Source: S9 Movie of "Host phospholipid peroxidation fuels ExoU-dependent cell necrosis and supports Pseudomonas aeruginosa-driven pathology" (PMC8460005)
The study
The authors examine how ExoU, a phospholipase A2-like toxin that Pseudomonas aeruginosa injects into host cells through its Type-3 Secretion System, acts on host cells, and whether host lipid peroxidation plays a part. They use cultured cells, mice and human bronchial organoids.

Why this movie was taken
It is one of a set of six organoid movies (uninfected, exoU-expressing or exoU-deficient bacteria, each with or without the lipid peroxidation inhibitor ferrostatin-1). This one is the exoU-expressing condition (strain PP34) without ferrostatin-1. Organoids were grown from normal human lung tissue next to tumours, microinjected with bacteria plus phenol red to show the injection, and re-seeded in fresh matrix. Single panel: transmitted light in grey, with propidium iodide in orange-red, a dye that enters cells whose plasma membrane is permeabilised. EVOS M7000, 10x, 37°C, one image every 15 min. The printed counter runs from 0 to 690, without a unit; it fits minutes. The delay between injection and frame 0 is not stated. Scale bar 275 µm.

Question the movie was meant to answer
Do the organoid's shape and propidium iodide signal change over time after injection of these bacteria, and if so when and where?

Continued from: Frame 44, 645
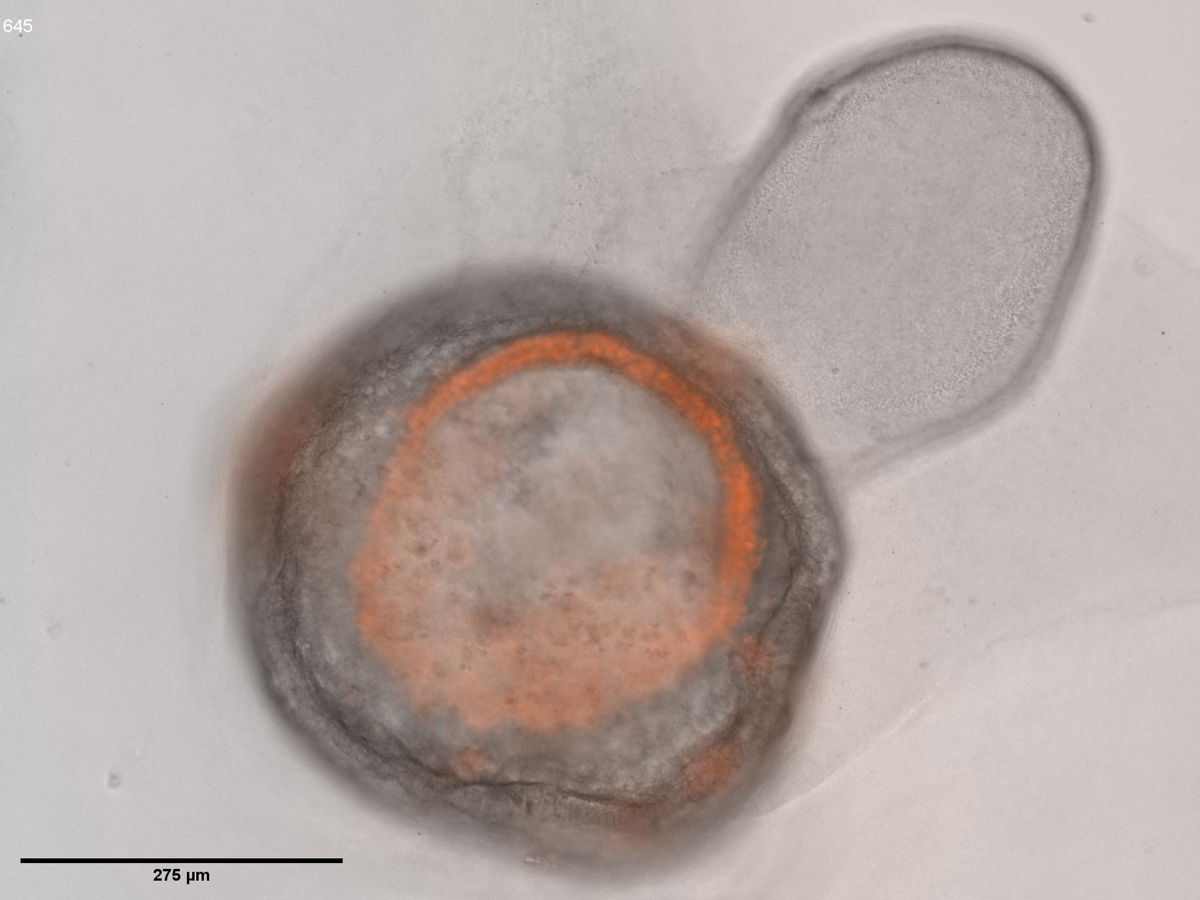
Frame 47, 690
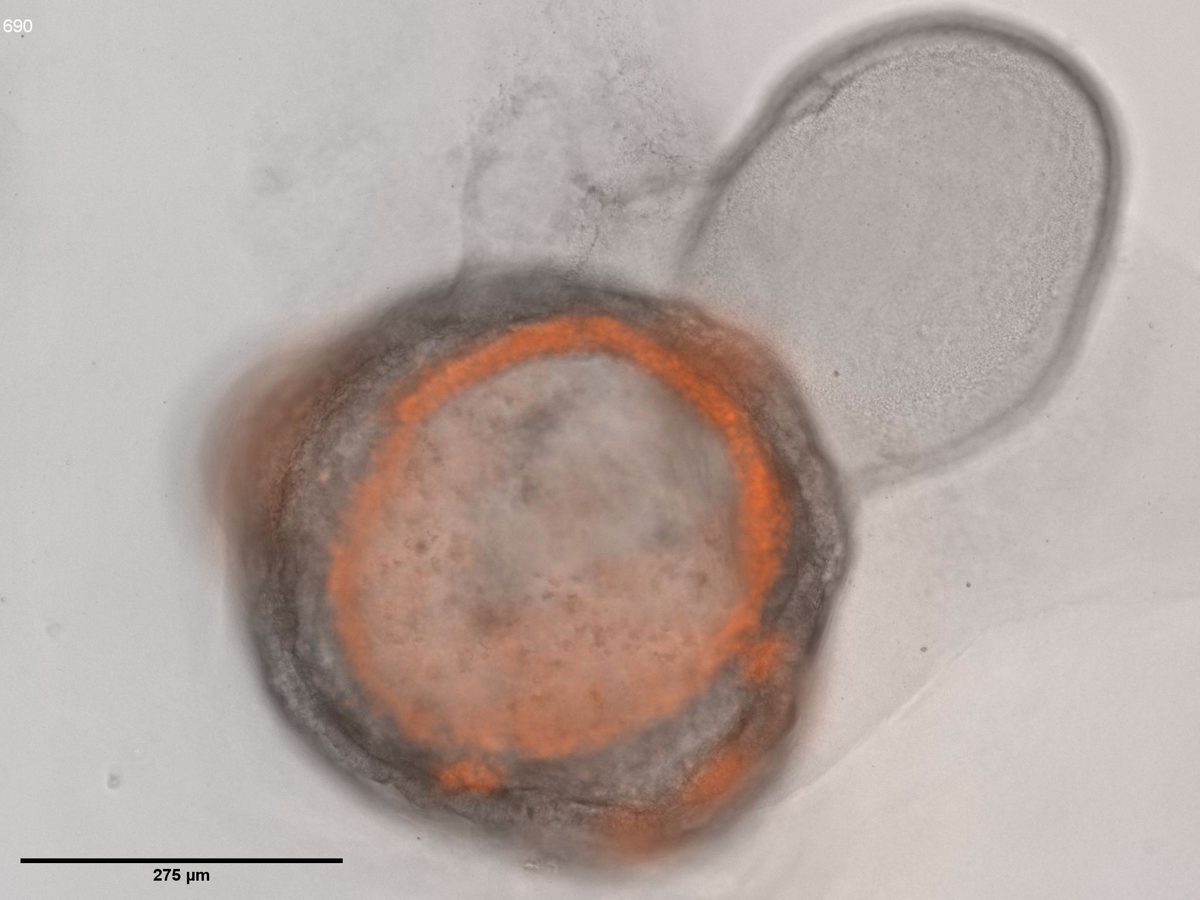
Death keeps advancing across the far and lower wall and now begins to absorb the separate sites ahead of it. The propidium iodide ring gains about 50 µm in span, to roughly 395 µm. It reaches the labelled patch beside the flank and nearly meets one on the lower wall; these patches also brighten or enlarge. On the far and lower sides the front still moves at about 0.5 µm per minute over wall that moves much less, so newly permeabilised cells, probably hit by ExoU, would explain the growth there.

The ring is not simply a narrow zone of recent death. Behind the front on its lower and far sides nuclei keep their label, and the pale centre also brightens, although light from out-of-focus dead cells may add to it. Near the neck the bright band moves outward together with its own texture, leaving less label behind. This fits a dead rim sliding back, perhaps around an opening, better than nuclei losing stain.

The labelled far flank bulges about 20 µm outward, probably as dying wall yields or luminal material escapes; elsewhere the cyst's outline barely changes. The outer mass expands by a similar amount, and granular strands become clearer in the adjacent matrix, suggesting bacterial growth and spread, although matrix deformation could contribute. Parts of the outer wall still exclude dye at the movie's end.

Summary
The bronchial epithelium encloses a fluid-filled lumen; its volume reflects ion-driven secretion balanced against leakage through junctions or breaks. Injected *P. aeruginosa* can deliver ExoU into these cells, and propidium iodide reports those whose plasma membrane fails. From clock 0 to 210 the cyst narrowed at a fading rate, from about 570 to 520 µm, while labelling stayed mostly in luminal clumps and scattered puncta. From about 270–285 it swelled, and a labelled streak over the lumen began to gain signal at the same time. The cyst peaked near 635 µm at 450–465 while the streak became a ring, which spanned about 250 µm by 495. A granular mass appeared beside the cyst at 465 as deflation began, fastest between 495 and 525, probably through a local breach. Draining ended near 520–525 µm, but death continued: the ring reached about 395 µm by 690, and separate sites appeared from about 600. Progressive ExoU injury probably explains the spread, although ExoU and lipid peroxidation were not visualised directly.

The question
Yes: both shape and propidium iodide signal change, and this movie answers when and where clearly for this organoid. Shape changes as slow shrinkage (0–210), swelling (about 270–465), outpouring of a granular mass with deflation (465–600), and a late bulge on the far flank (by 690). Propidium iodide rises in clumps until about 75, grows over the lumen from about 285, forms a ring by 390–420, expands strongly from 435, and covers much of the epithelium in view by 690, with extra patches along the flanks and lower wall. Some outer wall still excludes dye. The companion movies, one organoid each, show no such ring. The two exoU-deficient organoids shrank by about 5% and 12% and gained label in clumps or patches from the first hour, so the early clump signal here does not need ExoU. The exoU-expressing organoid with ferrostatin-1 kept mostly punctate label. This fits a role for ExoU and lipid peroxidation, but single organoids cannot establish it.

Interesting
1. The cyst swelled before widespread permeabilisation. The exoU-expressing organoid given ferrostatin-1 also swelled, by about 9% after an early dip, and collapsed after about 630. Neither exoU-deficient organoid swelled, and the uninfected ones changed by 2% or less at most times. ExoU may therefore promote fluid entry, perhaps through lipid signals that raise chloride secretion or through solutes from injured cells. The swelling is certain, its cause is not. Replicates, with CFTR or other chloride channels blocked, would test this.

2. Death travelled mainly as a patch with a clear front, at roughly 0.5–1 µm per minute, rather than at random. Ferroptotic trigger waves in cultured cells run at about 5.5 µm per minute (PMC11639682), so this front is slower and could be set by bacteria spreading along the apical surface, though slow spread of damage between neighbours remains possible. Late on, the side near the neck moved largely as tissue sliding outward. I am fairly confident of a front on the far and lower sides, but not of its mechanism. Fluorescent bacteria and a lipid peroxidation probe, imaged in 3D, could separate these.

3. The outer mass took up almost no dye and kept enlarging after draining stopped. It may be an expelled bacterial colony growing in the matrix; mucus swelling is possible. I am moderately confident that luminal contents escaped, less so of growth. Labelled bacteria, a mucin stain, and antibiotic added after the breach would test this.

